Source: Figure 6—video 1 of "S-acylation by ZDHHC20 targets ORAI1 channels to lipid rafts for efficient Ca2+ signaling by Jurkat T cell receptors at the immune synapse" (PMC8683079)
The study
The authors ask whether attachment of a fatty acid (S-acylation) to ORAI1, a plasma membrane calcium channel, affects its behaviour and T cell activation. They compare wild-type ORAI1 with a mutant, C143A, that lacks the modified cysteine.

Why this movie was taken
It is part of the live imaging of contacts (immune synapses) between T cells and antigen-presenting cells. Human Jurkat T cells lacking their own ORAI1 and stably re-expressing wild-type ORAI1-YFP (green) were added 1:1 to human Raji B cells on fibronectin-coated coverslips. The Raji cells had been pulsed with the superantigen SEE and stained with the membrane dye CellMask Deep Red (magenta). The companion video shows the C143A mutant; the genotype here comes from the caption, as no label in the frames confirms it. Single panel, both colours overlaid; imaged at 37 °C, one image every 30 s, printed clock 00:00 to 25:00 min. No scale bar.

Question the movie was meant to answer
Where is ORAI1-YFP in the Jurkat cells relative to their contacts with Raji cells, and does this change over time?

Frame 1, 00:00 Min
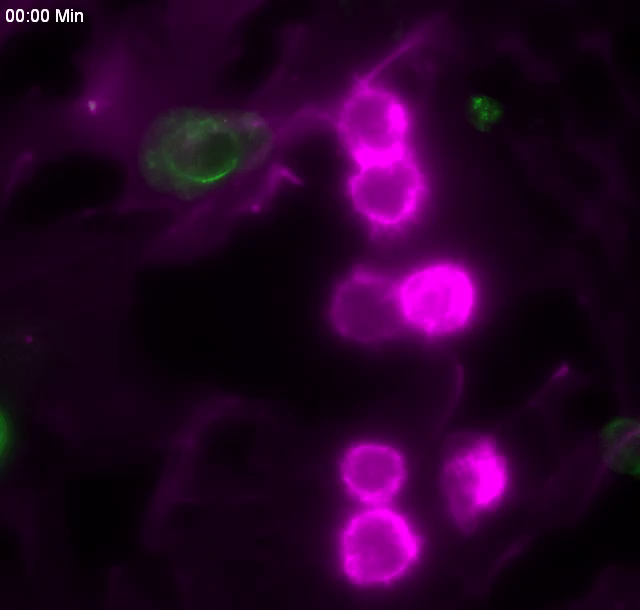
The Jurkat T cells and Raji B cells have not yet formed a clear synapse, so this frame gives the resting distribution of ORAI1. Raji cells present SEE on MHC class II, and the superantigen crosslinks this to T cell receptors carrying a matching Vβ chain, as on Jurkat cells. Other work shows that receptor signalling then generates IP3 and empties the ER calcium store; STIM1 senses the loss and opens ORAI1 at ER-plasma membrane junctions. The resulting calcium entry drives NFAT and gene expression. The experiment asks whether ORAI1, which can be S-acylated at C143, moves to the contact.

Several Raji cells, outlined by CellMask, adhere to one another in pairs, but such B cell-B cell contacts offer no T cell receptor to engage. The nearest large Jurkat cell lies apart from them, with a short protrusion on the side facing the upper pair. Its ORAI1-YFP is dim and diffuse, with a brighter arc around a dark oval. The oval is probably the rounded cell body standing above a thin spread skirt, so the arc would be its surface membrane, although a nuclear envelope cannot be excluded from one plane. No ORAI1 accumulates on the Raji-facing side. A smaller, punctate YFP-positive body near the upper pair may be a cell fragment or a Jurkat cell only partly in focus.

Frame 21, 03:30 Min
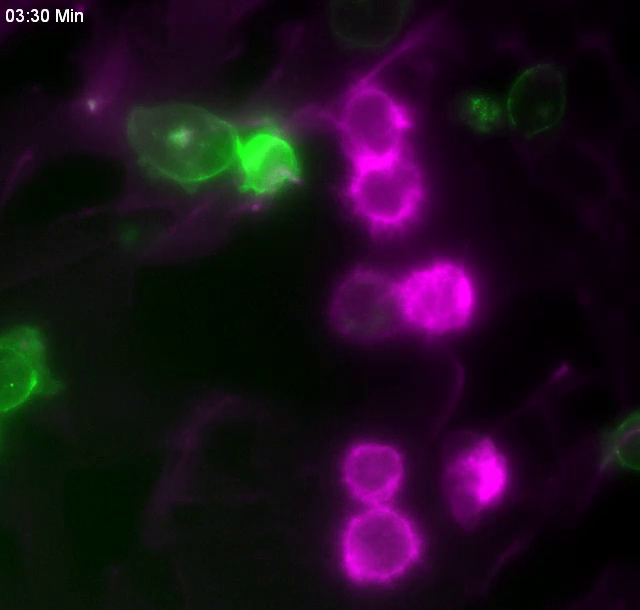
The Jurkat cells are settling and crawling, but none has yet clearly engaged a Raji cell. A strongly ORAI1-YFP-positive Jurkat drops in from above, blurred at 02:30 and in focus by 03:00, and abuts the large Jurkat, leaving a gap to the upper Raji pair. Its brightest side faces the other T cell, where no SEE-loaded B cell is visible; stacked membranes or high expression could explain this without channel recruitment. The CellMask-positive patch on its Raji-facing side overlies membrane strands already there, so it is not evidence of a synapse.

A dim Jurkat has also been settling at the field's edge beyond the upper Raji pair since about 02:00. It is the T cell best placed to meet that pair, but its ORAI1 forms an ordinary thin rim and a gap remains.

The large Jurkat first extends broad lobes, probably actin-driven probing of the fibronectin, then largely retracts them by 03:00, and the arc merges into its smooth outline as surface membrane should. A central ORAI1 spot appears, perhaps a Golgi or recycling endosome pool, though a focus change could also reveal it. Another Jurkat settles beside the punctate body, its ORAI1 in a thin peripheral ring, while one at the side edge moves in, ruffling.

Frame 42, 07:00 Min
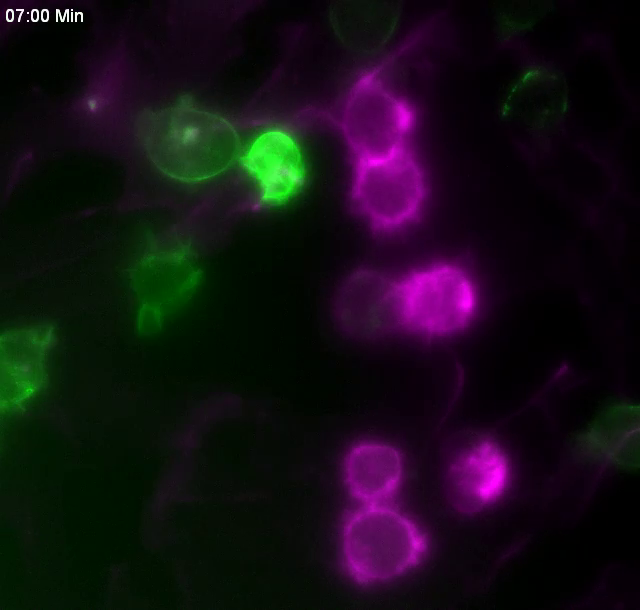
One Jurkat cell now makes the first likely contact with a Raji cell, while its neighbours are still searching. The dim Jurkat beyond the upper Raji pair lowers a faint, blurred lobe from about 04:00. The lobe bridges the gap around 06:00-06:30 and spreads over the near side of the upper Raji by 07:00. Such early spreading suits an actin-driven response to SEE-engaged receptors, although chance adhesion would look the same at first. The lobe carries little ORAI1, and the brightest membrane is along the sides of the cell body, so no channel gathers at this contact.

The strongly ORAI1-YFP-positive Jurkat changes its leading protrusion instead: a pointed lobe peaks around 04:00-04:30 and shrinks by 05:30, then ruffles form on its opposite end by 06:30. Such fast turnover probably reflects probing without a stabilising receptor signal. Its ORAI1 no longer concentrates beside the large Jurkat but follows membrane folds, which favours membrane overlap over recruitment as the cause of the earlier bright side.

The large Jurkat rounds up but keeps its central ORAI1 spot. A spiky Jurkat has landed nearby by 07:00. The punctate body disappears between 06:00 and 06:30, so it was only loosely attached. Its neighbour's ORAI1 rim now looks broken into bright patches; without a Raji contact, this could be membrane folding or a focus change.

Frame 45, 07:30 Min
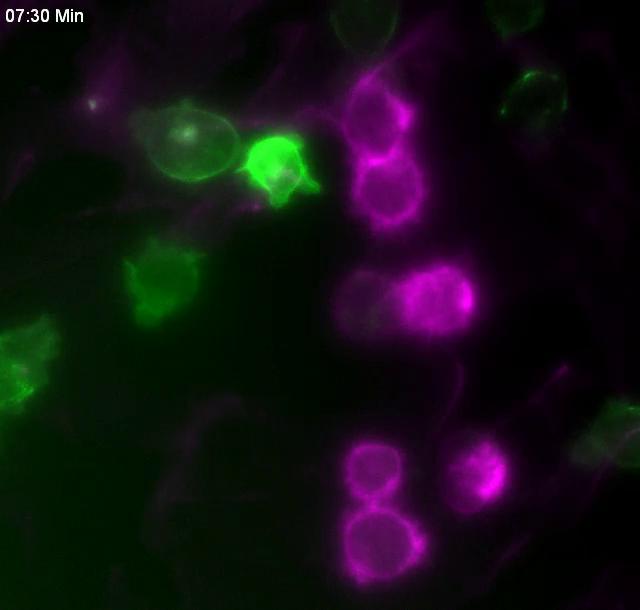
The two Jurkat cells nearest the upper Raji pair now differ: one is spreading on a B cell, the other still probing. The dim Jurkat beyond the pair keeps its faint membrane sheet draped over the near side of the upper Raji, so the contact has lasted more than a minute. ORAI1 remains brighter on that cell's sides than in the sheet.

The strongly ORAI1-YFP-positive Jurkat becomes angular within 30 s and pushes out a pointed process toward the lower Raji of the pair, plus a blunter one beside it. The tip stops about half a cell diameter short, so SEE-MHC cannot yet engage its T cell receptors there. ORAI1 labels these processes but stays brightest over the cell body, as expected if the channel simply rides along with actin-driven membrane. A thin spike still reaches the large Jurkat.

The large Jurkat's central ORAI1 spot also carries CellMask signal, and so does a patch in the bright Jurkat. Dye shed by Raji cells and endocytosed could explain this, making a recycling endosome likelier than Golgi for the spot, although blur from underlying stained strands remains possible.

The spiky Jurkat rounds up as its tail-like lobe shortens, while the Jurkats at both side edges extend faint, broad lobes.

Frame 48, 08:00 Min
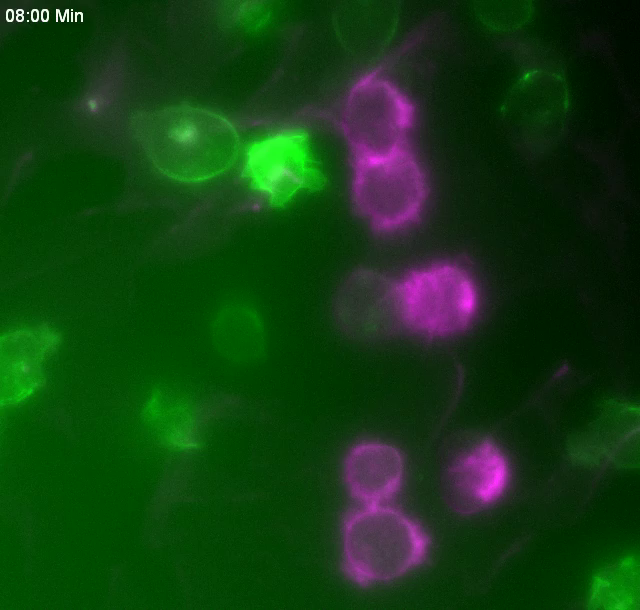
A new batch of Jurkat cells has probably reached the coverslip, by addition or by settling after the medium was disturbed. Within 30 s, YFP-positive cells appear at the upper edge and lower corner, a dim rounded one lies out in the open, and haze fills much of the field, as unfocused cells overhead would cause. The haze, or a display change, could explain the brighter ORAI1 rims, so they do not show channel recruitment.

The established contact survives this. The dim Jurkat beyond the upper Raji still has membrane on that B cell, now starting to bulge down its outer flank, which argues that the contact is adhesive rather than accidental.

The spiky Jurkat is gone from its place. The ruffled cell about two diameters away may be the same one, but crawling is too slow for that jump, so it was probably swept loose. The Raji cells and the large Jurkat hold their positions.

The strongly ORAI1-YFP-positive Jurkat loses its spike to the large Jurkat and broadens its pointed process into a ruffled lobe, still short of the upper pair. The weakly labelled cell touching the middle Raji is probably a poorly stained Raji: CellMask outlines it, and its faint signal in the YFP channel lies inside the cell, as autofluorescence would, rather than in a clear membrane rim.

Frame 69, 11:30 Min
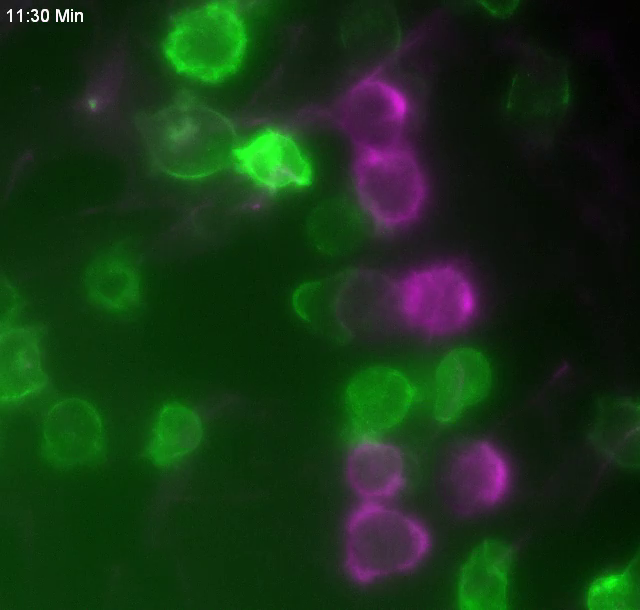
The newly arrived Jurkat cells are landing and adding T cell-B cell contacts to the one already on the upper Raji. There the first Jurkat keeps spreading, and its faint membrane bulges well down the B cell's outer flank from 08:30. Haze eases as new cells come into focus, supporting settling from above.

The dim Jurkat points a process toward the weakly labelled cell beside the middle Raji by 08:30. It touches that cell around 09:30-10:00, then broadens the tip and draws its body up until it cups the cell by 11:30. This resembles early synapse spreading, where actin enlarges the receptor-engaged face, and it supports the partner being a Raji. ORAI1 is nevertheless brightest on the Jurkat's far side and faint along the contact, so recruitment is not evident, though focus could exaggerate the difference.

Another dim Jurkat reaches the lower Raji of the upper pair and spreads faint membrane over it by 11:00, and a brighter one extends ORAI1-bearing membrane onto the smaller lower Raji. Neither contact shows clear enrichment yet. A neighbouring Jurkat's bright ORAI1 spot disperses by 10:00 without a Raji contact, suggesting transient membrane folding.

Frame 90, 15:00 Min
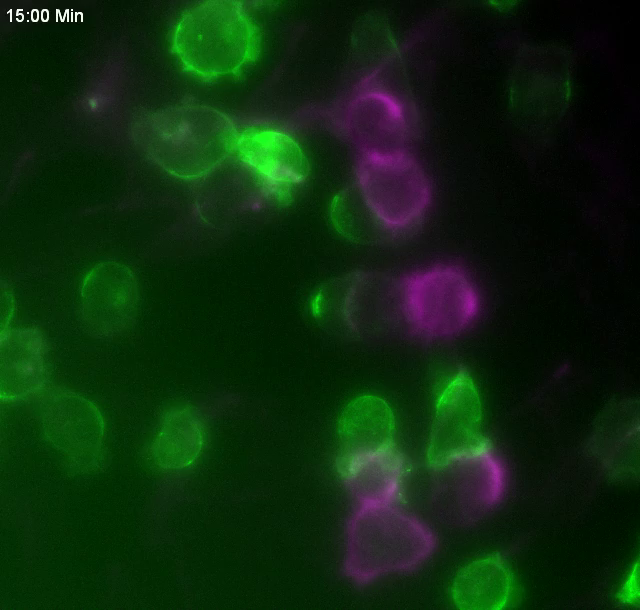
Two more Jurkat cells form synapse-like contacts, on the lower Raji cells, and in both ORAI1 is conspicuous in the membrane advancing over the B cell. The Jurkat on the small Raji carries a bright ORAI1 front at 12:00-13:00, spreads it as a skirt over the cell, and sends ORAI1-positive specks down that Raji's flank, close to the large Raji by 15:00. Its neighbour extends a lobe at 13:30, meets the separate Raji at 14:00 and has an ORAI1 band along the interface by 14:30. By 15:00 the band is brightest toward one edge, about twice the signal over the cell body. In other Jurkat cells ORAI1 also accumulates at synapses, in some 40% of cells 15 min after contact with stimulating beads [PMC8583858]. Ruffled membrane seen edge-on could still supply much of this signal, and this cell's rear is brighter.

Elsewhere ORAI1 goes to the far side. On the weakly stained Raji, the Jurkat's distal crescent shrinks into a compact cap; the Jurkat on the lower Raji of the upper pair develops a similar crescent; and the one on the upper Raji concentrates ORAI1 into two distal patches. Such persistence makes focus alone a weaker explanation. In other work, activated T cells form distal ORAI1 caps, so these may be such caps, though no calcium signal tests activation here.

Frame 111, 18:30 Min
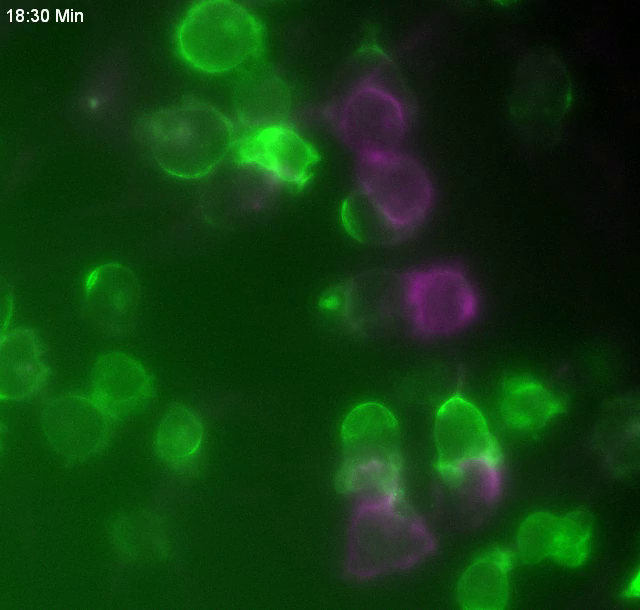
The Jurkat cells in contact with Rajis tighten their grip, and most strengthen ORAI1 on the side away from the B cell. The Jurkat on the separate Raji pushes lobes down both flanks between 15:30 and 17:30, probably by actin-driven spreading, and cups it. Its ORAI1 does not leave the contact: a bright patch stays at one edge throughout, at about 80% of the rear's brightness, while the other lobe is dimmer until about 18:30. A stable patch is more than passing ruffles would give, though a held fold could do it. The rear brightens to a peak around 17:00, drawn out by a thin tether.

The Jurkat on the small Raji gains a rear ORAI1 cap. Its skirt keeps ORAI1 too, in patches and in the specks that now reach the junction with the large Raji, so this cell holds pools at both ends. The cap opposite the weakly stained Raji condenses into a spot and moves inward as that Jurkat shortens. On the upper pair, one Jurkat keeps its far-side crescent, and the other gathers its two patches into a single distal cap by 18:30.

A Jurkat with no visible Raji partner also builds a one-sided crescent, faint at 15:00 and strong by 17:00. Capping therefore may not require a synapse, unless its partner is unstained or out of focus. The strongly ORAI1-YFP-positive Jurkat ruffles toward the upper pair without reaching it.

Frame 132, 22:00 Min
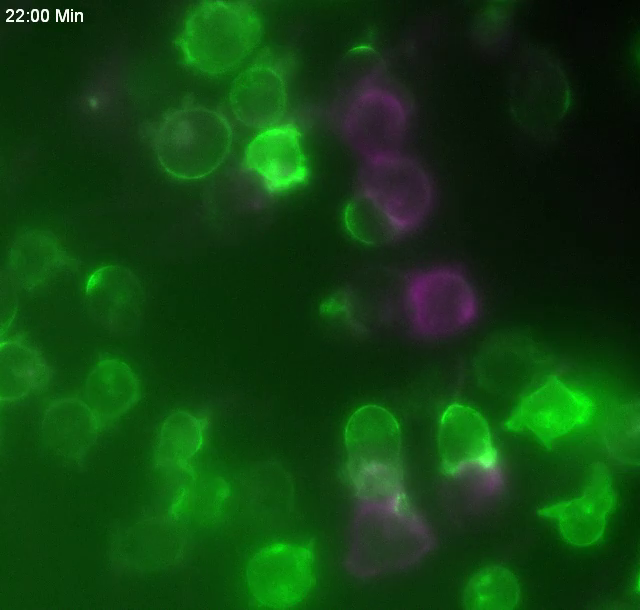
The engaged Jurkat cells hold their Raji contacts, but ORAI1 has not settled into one shared pattern. On the separate Raji, the Jurkat draws in one lobe by about 21:30 and shortens slightly, while the ORAI1 patch at the opposite edge of its contact keeps strengthening. The patch matches the rear by 20:00 and is at least 1.2 times as bright at 22:00, as the rear fades. It has held the same edge for about seven minutes, which makes local ORAI1 enrichment plausible, though a stabilised membrane fold could do the same. On the small Raji, the trailing specks gather into a compact ORAI1 spot where that Raji meets the large one.

The far-side caps vary. The one opposite the weakly stained Raji loosens and fades, whereas the Jurkat drawn over the upper Raji brightens its distal cap steadily, by nearly half from 19:00 to 22:00. The Jurkat without a visible partner keeps its crescent, so capping still cannot be tied to synapses.

The strongly ORAI1-YFP-positive Jurkat extends spikes toward the upper pair, then retracts and parts from the large Jurkat, probably for want of a stabilising receptor signal. More Jurkats land by 21:30-22:00, bringing haze that could inflate some of the late brightness.

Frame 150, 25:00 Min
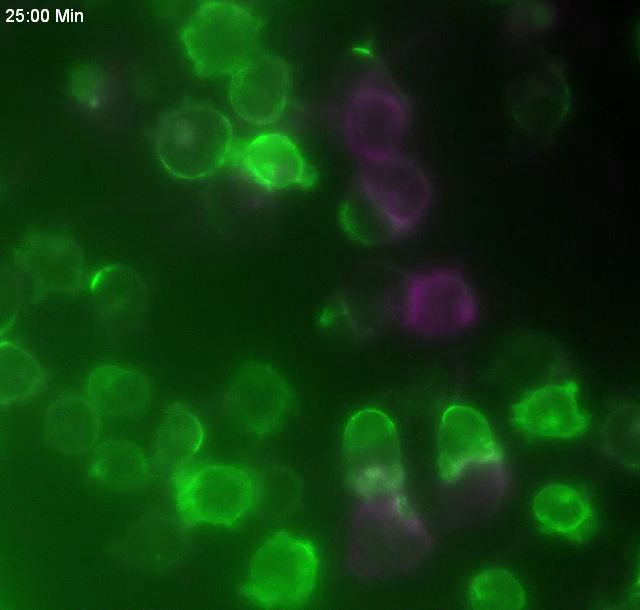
ORAI1 at the separate Raji's contact reaches its highest level relative to the rear, then falls back. The compact edge patch stays bright until 24:00, about 1.3 times the rear at 23:30, and it outlasts nearby haze, so haze did not create it. It fades from 24:30, and by 25:00 it is no brighter than the rear. The remaining ORAI1 looks like a continuous band along the Jurkat's concave face because the patch has dimmed; the middle of the contact does not brighten, so sideways spreading of the channel is not supported. A flattening fold, a slight tilt of the contact, or removal of channel from the edge could explain it. On the small Raji, an ORAI1 cluster brightens within the overlapping skirt from about 23:00 until it rivals the rear, possibly vesicles or folds at the contact, while the spot at the junction with the large Raji persists.

Most far-side caps persist, and the one over the upper Raji is the brightest yet. Another Jurkat without a visible Raji lengthens a crescent that has been forming since about 14:00-15:00, further weakening any link between capping and synapses, although CellMask has faded to about a quarter and a poorly stained partner could be missed. The strongly ORAI1-positive Jurkat reconnects with the large one by 23:30, so their separation was temporary.

Some contacts thus carry ORAI1 alongside distal pools, but this movie alone cannot show whether S-acylation directs it there.

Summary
Jurkat T cells search for B cells with actin-driven protrusions. In other work, SEE on Raji MHC class II engages their T cell receptors, and store depletion then opens ORAI1 through STIM1. ORAI1-YFP at first follows the Jurkats' surface, folds and an internal spot. The first contact is easily missed: a dim Jurkat beyond the upper Raji pair lowers a faint lobe from 04:00, reaches the upper Raji by 06:00-06:30 and spreads over it. New Jurkats appear at 08:00; one cups the weakly stained Raji by 11:30, another spreads on the lower Raji of the upper pair, and both hold ORAI1 mainly on the far side. From 12:00 one Jurkat spreads over the small Raji, and another meets the separate Raji at 14:00, both with ORAI1 bright in the advancing membrane. On the separate Raji a contact-edge patch persists from about 15:00 to 24:00 and outshines the rear after 20:00, then fades. The Jurkats hold these contacts to the end, probably through receptor signalling, adhesion and actin, though none of these is labelled.

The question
The movie answers this partly. ORAI1-YFP does change position after contact, but not in one direction. The clearest contact enrichment is at the separate Raji: a band at 14:30, then an edge patch rising from about 0.8 of the rear's brightness (15:00-18:30) to 1.3 (23:30), and back to about equal at 25:00. The Jurkat on the small Raji has a bright front at 12:00-13:00, then a rear cap, and regains a cluster over the B cell after 23:00. The Jurkats on the upper Raji, its lower partner and the weakly stained Raji hold ORAI1 mainly distally. So two of five engaged cells show contact enrichment, alongside rear pools. In other Jurkat cells, ORAI1 accumulated at stimulating beads in about 40% at 15 min [PMC8583858]. Folded membrane could mimic recruitment because no reference membrane marker labels the Jurkats. The companion movie's caption places C143A ORAI1 opposite the synapse, yet several mutant cells there are also brightest beside a Raji. With so few contacts, the two movies do not by themselves show what S-acylation does.

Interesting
1. Far-side ORAI1 caps form in engaged Jurkats and in at least two without visible Raji partners, from about 14:00-15:00. The cap over the upper Raji more than doubles in brightness between 17:00 and 25:00 as its cell is drawn onto the B cell. They could be distal signalling caps, or uropod-like membrane in polarised cells. The caps are clear, but their cause is uncertain. Calcium imaging with STIM1 and a membrane marker, with and without SEE, would separate these.

2. The large lower Raji becomes less round from about 06:00, pointed by 08:00-10:00 and nearly triangular by 15:00-18:30. The change starts before any Jurkat touches the adjoining small Raji, so spreading on fibronectin is the likelier start; later pulling through the small Raji remains possible. The shape change is clear, its cause a guess. Traction imaging, Raji cells alone and actin inhibition in the Jurkats could test it.

3. ORAI1-positive specks run down the small Raji's flank from about 13:00, reach the junction with the large Raji by about 17:00 and form a compact spot there by 20:30. The Jurkat's skirt may reach a second B cell, or membrane may have been transferred. The spot is clear, but which cell holds it is not. Confocal stacks with T cell receptor labelling and separate markers for both cell types would help.

